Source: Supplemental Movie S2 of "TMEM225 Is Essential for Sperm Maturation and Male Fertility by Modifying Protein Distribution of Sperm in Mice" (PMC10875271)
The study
The authors made Tmem225 knockout mice (C57BL/6) with CRISPR/Cas9 and compared male reproduction and sperm with those of heterozygous mice, which serve as controls throughout.

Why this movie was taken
It is part of the sperm motility tests. This is the heterozygous control; a companion movie shows knockout sperm. For the motility assay, the cauda epididymis was placed in 500 µl of human tubal fluid medium, sperm swam out for 15 min at 37 °C, and the supernatant was examined. Single panel; the view looks like transmitted light (dark sperm on a pale pink background), and no fluorescent marker is mentioned. No clock or scale bar is visible in the supplied frames; frame interval and magnification are not stated. The file has 374 frames, of which about 135 are distinct, so many are repeats.

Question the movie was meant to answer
How do sperm from the cauda epididymis of control mice move in medium, what share of them move, and do they travel or stay in place?

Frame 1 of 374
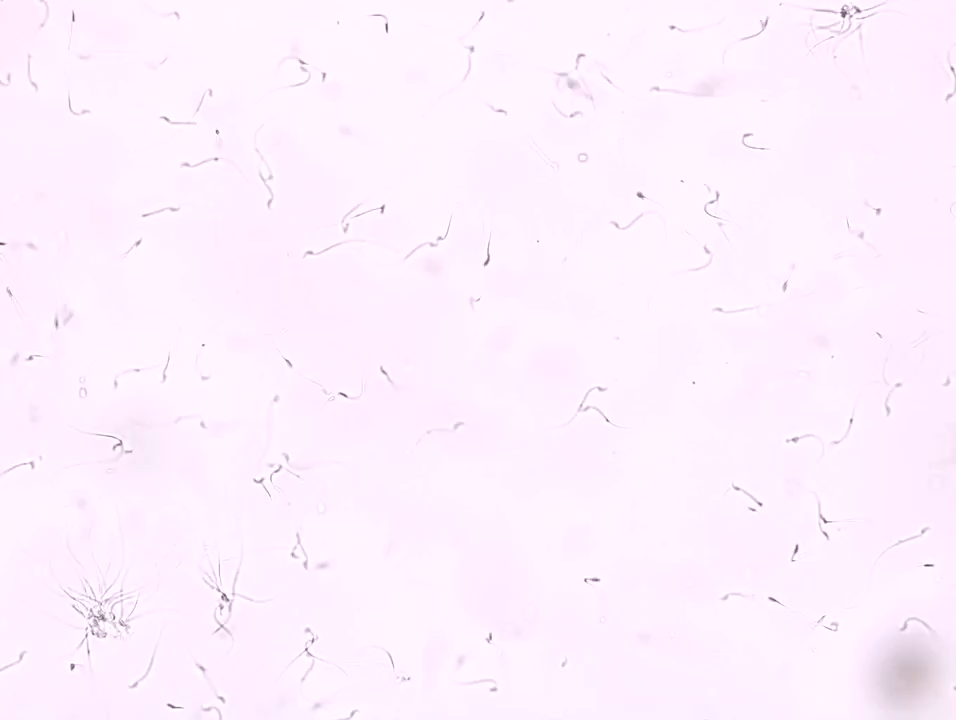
These are mature mouse sperm released from the cauda epididymis, each a hooked head carrying the condensed genome and acrosome, a thicker midpiece packed with mitochondria, and a long, tapering principal piece. Dynein motors slide the axoneme's microtubule doublets against one another, bending the flagellum into waves that push the cell forward. From other work, sperm gain the capacity to swim during epididymal transit but are held quiet in the cauda; dilution into bicarbonate- and calcium-containing medium raises cAMP, activates PKA and starts vigorous beating. These heterozygous males keep one intact Tmem225 copy, so the test here is what control motility looks like: how many sperm beat, and whether beating carries them anywhere.

Most sperm have already dispersed as single cells or small, possibly chance, groupings, with heads pointing in many directions. Their flagella range from nearly straight to strongly curved, as expected of cells caught at different beat phases, though an immotile tail can also be bent, so one frame cannot give the motile share. A few sperm have gathered into rosettes, heads together and tails radiating outward, probably by head-to-head agglutination; these could beat without travelling far. Faint distal tails may simply be thin or out of focus.

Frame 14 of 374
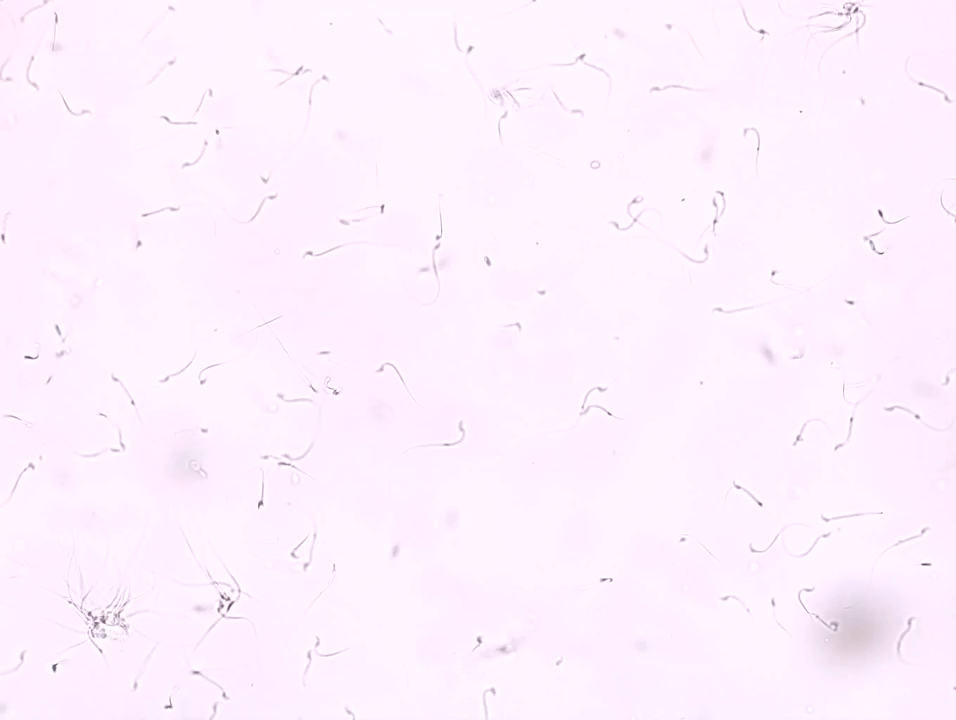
The control sperm are now shown to be motile, in at least three states. Many cells have swum: in open fluid, sperm leave their positions and others appear in new places within a few frames, and companions of a small group in the lower right have separated. A second class beats in place. Head positions hold while the flagellum is redrawn, as in the cell beside the dense blur, whose tail swings from one side to the other. Dynein is bending these axonemes, but the head is probably stuck to the glass, so the thrust yields no travel. A third class keeps both head and midpiece fixed throughout, including the crossed pair near mid-field, and is probably immotile or firmly stuck, although thin distal tails are too faint to judge.

Passive drift is a weak explanation for the travel: attached cells stay put, and the blurred body and the small ring drift in different directions. The large rosettes stay anchored while their radiating tails rearrange, supporting the earlier idea that agglutinated sperm beat without progress. A smaller cluster near the top does travel: it begins as a blur and moves steadily left as its tails come into view, so not every rosette is anchored.

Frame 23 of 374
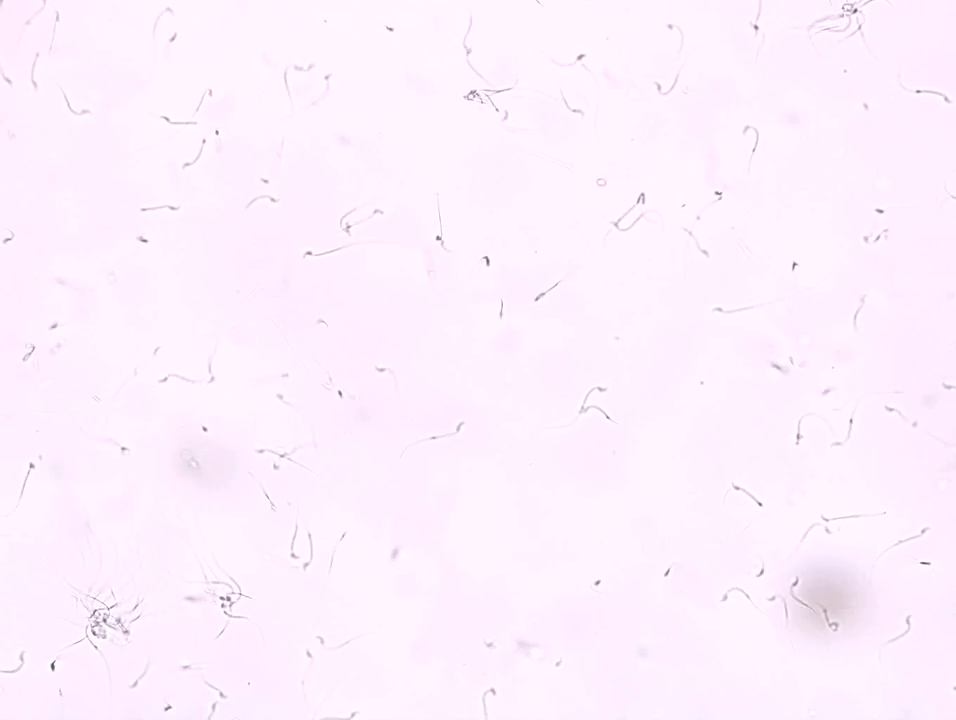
The same split persists: some control sperm travel while others beat where they are held. The tethered cells now show the beat more clearly. The sperm beside the dense blur keeps its head roughly in place as its flagellum curves one way, straightens and curves back, so dynein activity is alternating between opposite sides of the axoneme. A nearby pair swing their midpieces and tails about nearly fixed heads. Another head, with no clear tail, turns in place, probably because its flagellum beats out of the focal plane.

Free swimmers still enter and leave, including one newly seen in open mid-field fluid. The crossed pair and several straight cells keep their heads and midpieces unchanged, strengthening the case that they are immotile or firmly stuck.

The small upper cluster keeps moving left and sharpens as it comes into the focal plane, so its radiating sperm can now be told apart, with their heads together toward the leading side. Combined thrust may push it, since the small ring drifts the other way, but local flow at its depth could also carry it.

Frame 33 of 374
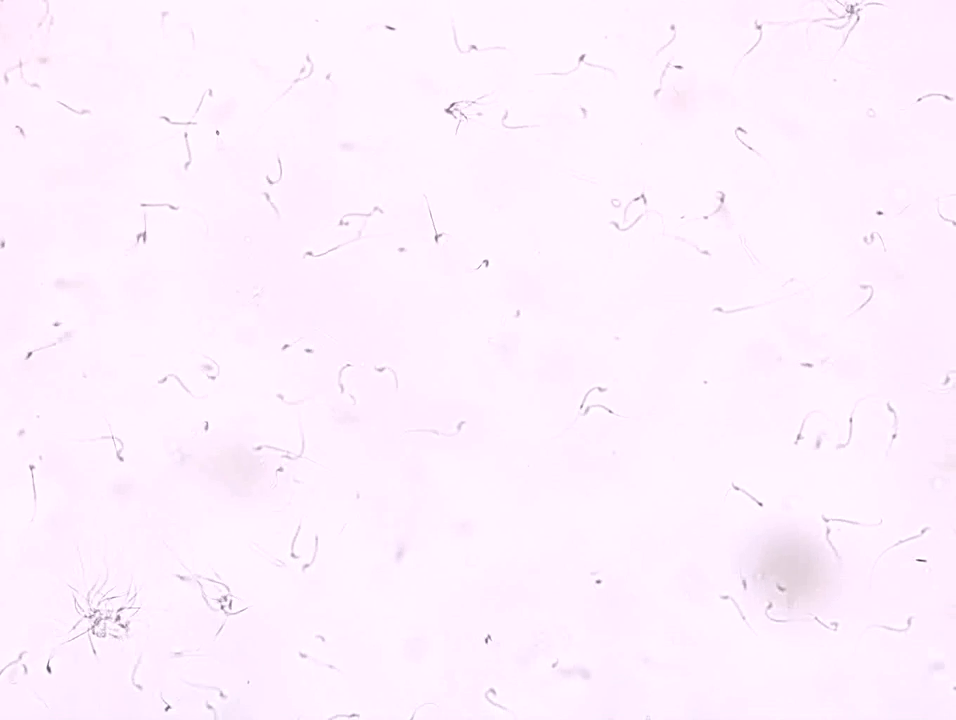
The control population still mixes travelling sperm with sperm beating in place, and the stuck cells show different amounts of axonemal movement. Above the dense blur, one sperm holds its head while its flagellum swings from one side, through straight down, to the other, as alternating dynein activity would produce. The straight-tailed cell touching it changes more slowly: its distal tail gradually curves over. This may be weak bending of its own, or its active neighbour may be pushing it through contact or fluid drag. I would therefore no longer count every straight cell as unchanging. The mid-field pair and the short, straight cell above the blur still hold their shape.

Two sperm have left open mid-field fluid, while others have appeared elsewhere, so free swimming continues. The small upper rosette keeps moving left with its heads leading and its tails trailing, while the two large lower rosettes hold position. The small ring drifts right and down over the same frames, so combined flagellar thrust is likelier than one shared current, though flow may differ from place to place.

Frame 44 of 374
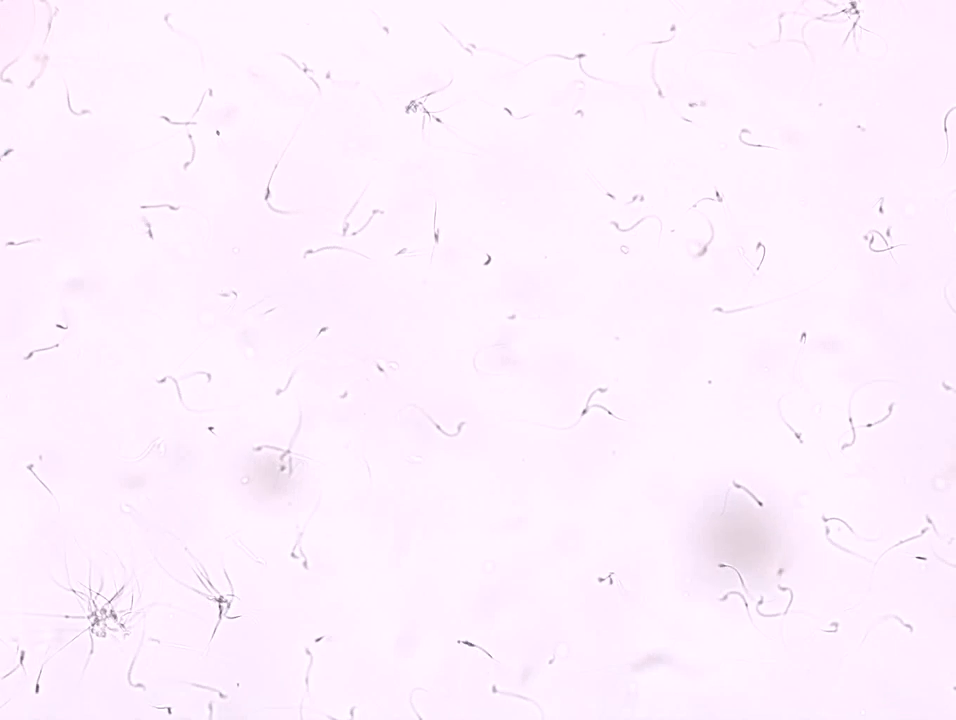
At least one control sperm seems to pass from travelling to beating nearly in place. It appears just below the dense blur, next to an attached cell, and its head then stays close to one spot while its flagellum hooks, curves and extends again. Its axoneme is still active, so it is probably pausing or loosely held; other work on mouse sperm describes such reversible attachments (PMC4354980). Some sperm beating in place may therefore be held swimmers rather than cells unable to progress.

In the mid-field pair the heads and midpieces hold, but a long, thin distal tail now sweeps out sideways, so at least one flagellum may still bend where it is free. A thin tail also shows on the short, straight cell above the blur, although focus could explain either.

The small upper rosette travels farther left while its tails rearrange. The two blurred bodies drift in opposite directions, which argues against uniform flow, but a local current remains possible.

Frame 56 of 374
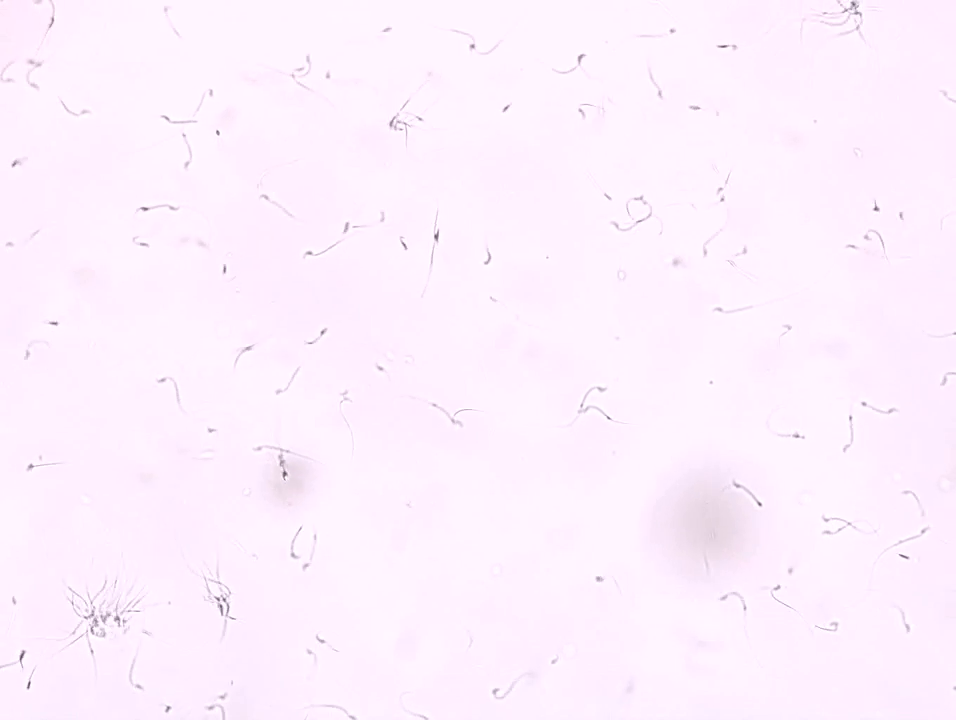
The attached control sperm keep beating throughout, so their axonemes stay active while adhesion probably blocks travel. To the right of the dense blur, two sperm stay anchored side by side while their tails cross, separate and cross again, without obvious synchrony, so each flagellum is probably driven by its own dynein. Nearby, the linked pair swings apart, each cell pivoting about a nearly fixed end. Free swimming also continues, as single cells leave and enter open fluid.

The loosely held sperm below the dense blur shifts a little, fades in and out, and ends as only a faint thin line, so it may have tilted or swum out of focus.

The thin tail on the short, straight cell above the blur reappears repeatedly, making it more likely a real tail bent back from the stiff midpiece. The small upper rosette and the dense blur both move leftward, but the blur is far out of focus, and the ring and a small speck closer to the rosette do not go left with it. Thrust therefore remains likelier than one shared flow. The larger rosettes hold as their tails rearrange.

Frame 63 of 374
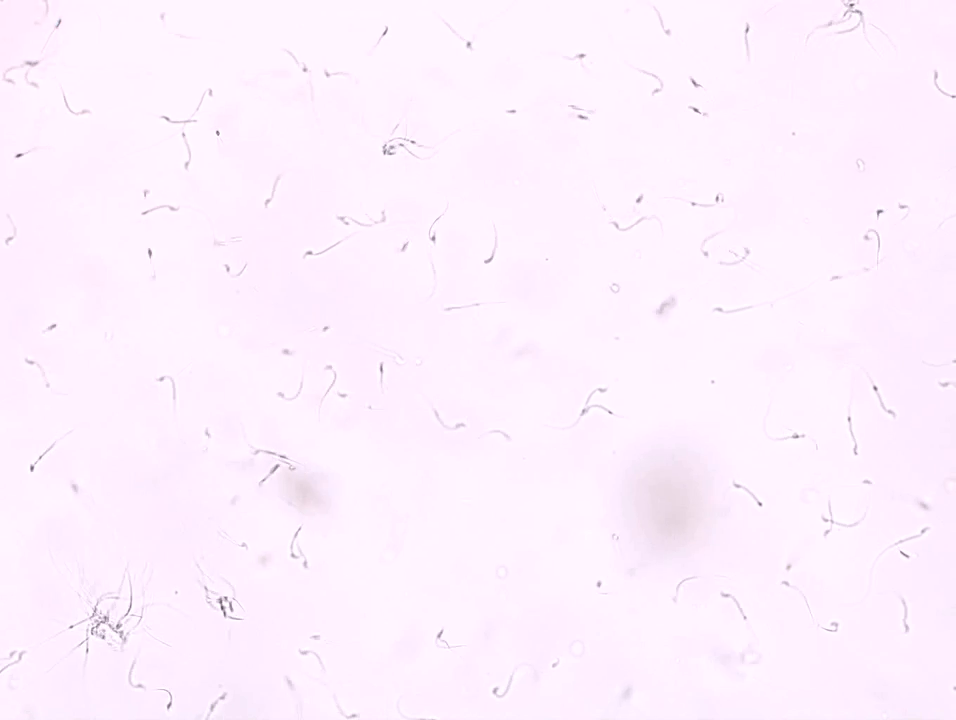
Single control sperm continue to swim freely while others pivot where they are held. One cell leaves the attached sperm below the dense blur and moves away head first, its flagellum trailing in changing curves. If it is the same cell throughout, this is slow but real progress, driven by its own beat.

In the linked pair, the held part differs: one cell keeps its head in place while its midpiece swings, and the other keeps a dark spot, possibly the residual cytoplasmic droplet that mouse sperm often retain on the flagellum (PMC3796460), nearly fixed while its head swings. Adhesion is therefore probably not limited to the head. The crossing pair still redraws its tails. In a three-cell group near the upper left, the two upper sperm keep their shape, as expected of immotile or fully stuck cells, while the midpiece of the lower one tips only slightly about its head.

The small upper rosette now heads downward instead of leftward. The small ring moves similarly but less, while the dense blur still goes left, so uneven thrust gains weight over simple flow. The large lower rosettes hold while their tails flare and regroup.

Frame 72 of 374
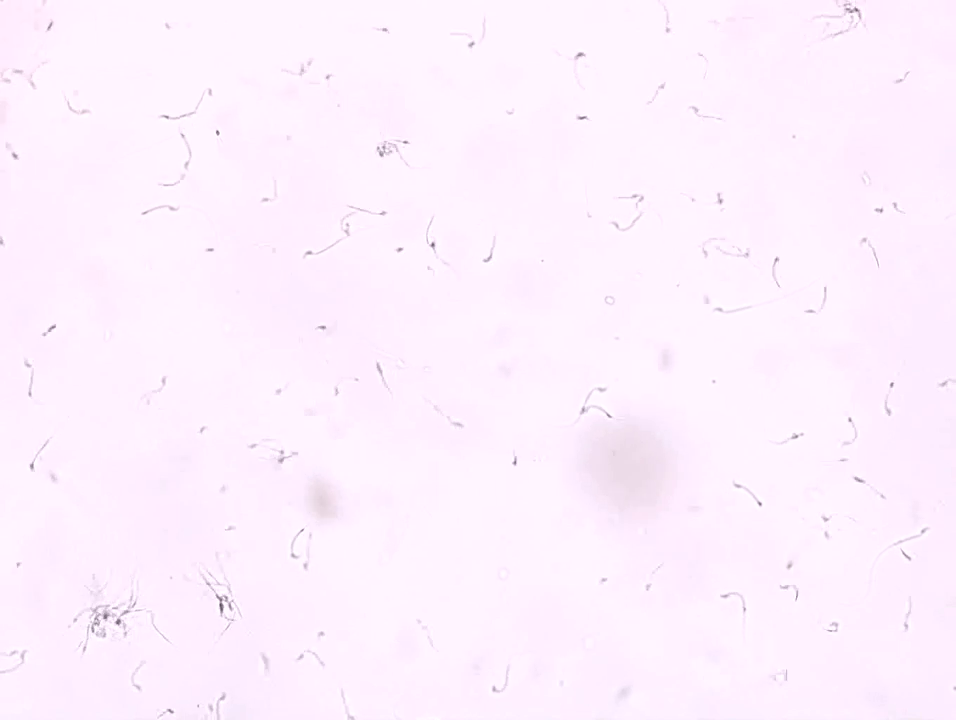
The control population keeps its mix of swimmers, held beaters and still cells, and the tethered sperm again show that beating can be active without carrying a cell anywhere. In the linked pair right of the dense blur, one sperm keeps its head fixed while its midpiece sweeps from one side to the other and partly back. Its partner keeps its dark spot in place and swings its head sharply to one side, back, and out again. This supports two attachment sites with dynein still bending both axonemes. New single sperm also appear in open fluid.

The long-tailed sperm above the blur and the short cell beside it hold place and shape while nearby debris drifts, so they are probably stuck to the glass as well as not visibly beating. The upper two cells of the upper-left trio also hold, but the lower one rocks its midpiece about its held head. A free sperm swims up to it from below and lies beside its head at the end.

The small upper rosette has nearly stopped although the ring still drifts, so its earlier travel was intermittent; temporary adhesion or balanced thrust could explain the pause.

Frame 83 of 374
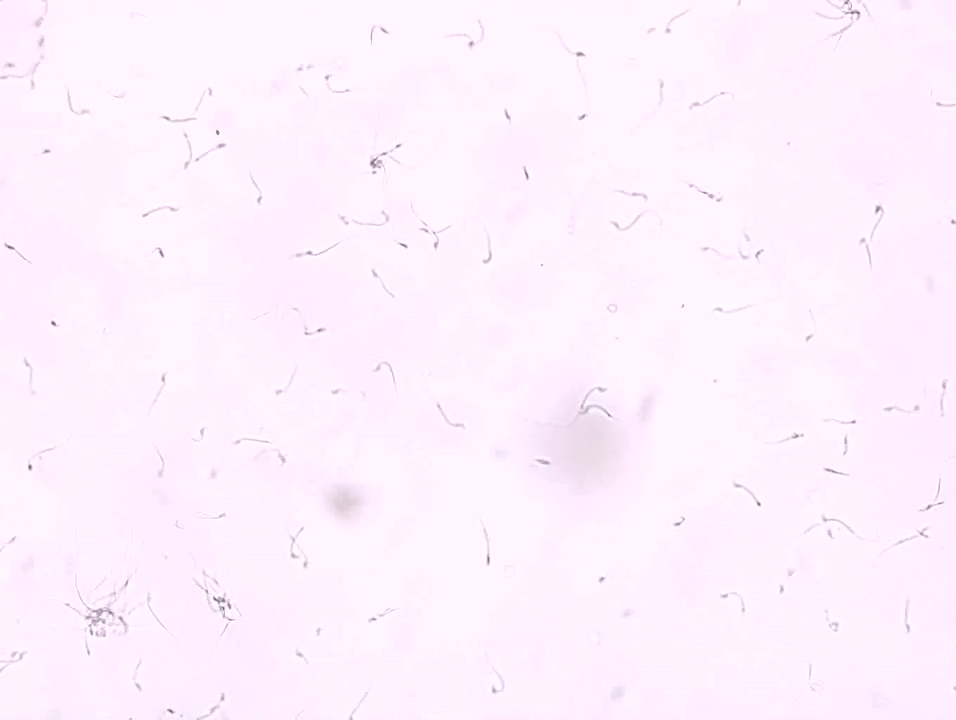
Tethered control sperm keep beating in repeated cycles, which points to sustained dynein activity rather than isolated twitches. To the left of the dense blur, one sperm hooks strongly, straightens and hooks again with little net travel, while its lower neighbour holds its head and redraws its midpiece and tail from nearly straight to bowed. Short-lived dark cells still enter and leave the open fluid between them, so free swimming continues. The arched pair at the blur's upper edge keeps its heads and midpieces in place throughout and is probably held firmly.

The sperm that reached the upper-left three-cell group proves to be a passing swimmer. It advances head first past the lower cell's head and on toward the dark speck beyond, its flagellum trailing, while that lower cell stays held and rocks its midpiece. Contact with a stuck neighbour therefore need not stop a swimmer.

The small upper rosette moves again, down and slightly left. The ring also drifts down, but less, so flow may explain part of this, with uneven thrust adding the rest.

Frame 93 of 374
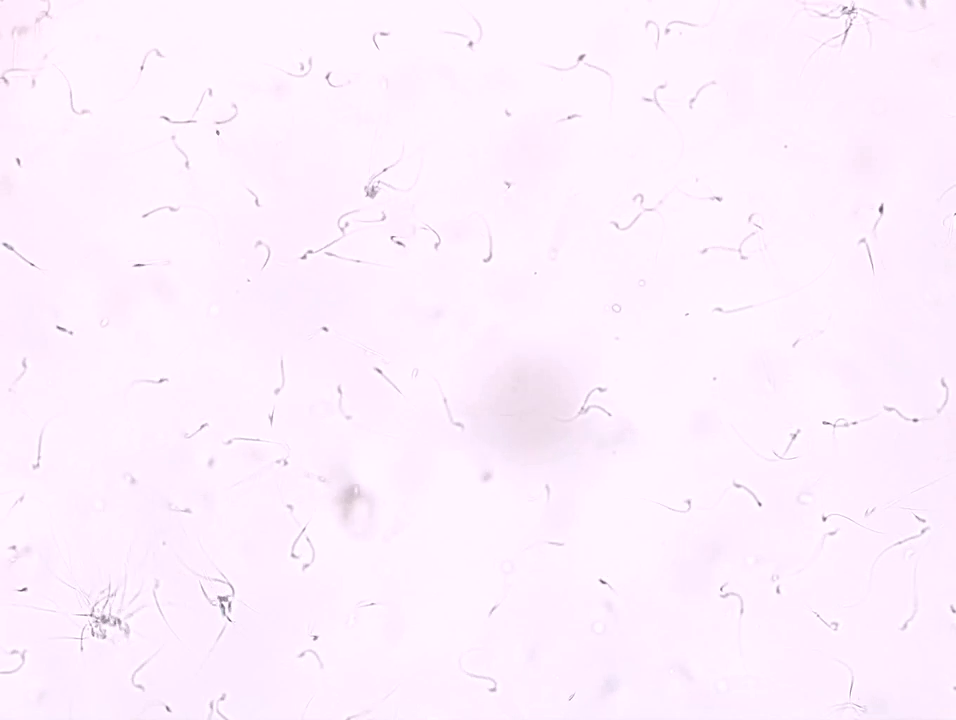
The control sperm go on mixing real progress with anchored beating, and the small upper rosette now gives better evidence that beating can move a whole cluster. It shifts downward while its long tails rearrange and the nearby ring stays almost level. A small speck farther along drifts the same way but only about a third as far, so unbalanced thrust seems likelier than a shared current alone, though flow could differ with depth. The large lower rosettes also flare and regroup their tails but hold position, probably adhering more firmly.

Below the small rosette, a single sperm appears to swim head first toward an attached cell, its flagellum trailing first bowed, then extended, if it is one cell throughout. Left of the dense blur, the hooking sperm repeats its hook-and-straighten cycle, and its lower neighbour again redraws its tail about a held head.

In the arched pair at the blur, the thick arches hold, but a thin distal tail gently changes its curve, from weak beating or passive motion, so the pair cannot be called immotile.

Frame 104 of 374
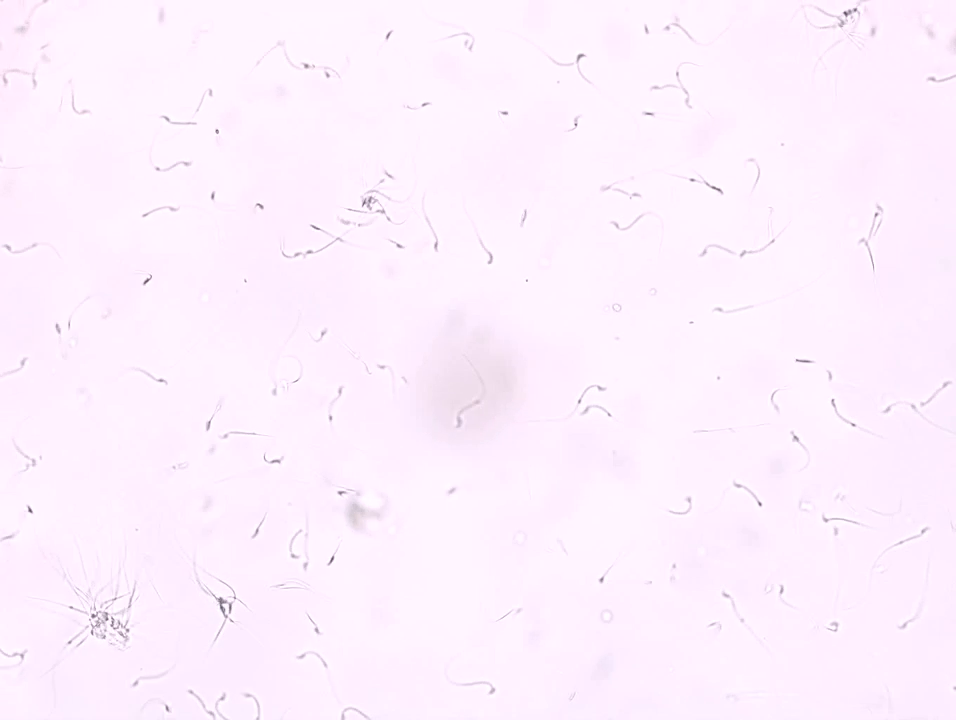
The beat of a tethered sperm now reverses across its own head, showing again that the axoneme keeps working while the cell cannot travel. The sperm at the blur's left edge keeps its head in place as its flagellum first leans left, bows and hooks, then rises nearly straight, and finally bends to the right with a long tail curving back overhead. Dynein activity alternating between sides of the axoneme would produce this swing. In the upper-left trio, the lower sperm also lets its midpiece swing from upright to fully leftward about its held head, so this cell is not immotile.

The dense blur drifts across the tethered cell without displacing its head. The arched pair also holds position as the blur leaves, so both are probably held by the glass rather than by that body. Elsewhere, short-lived single sperm still enter and leave open fluid.

The small upper rosette shifts down again, mostly in one mid-interval step, while the nearby ring stays put and a speck between them drifts slightly down and left. This fits intermittent, unbalanced thrust with some help from flow. The large lower rosettes remain anchored.

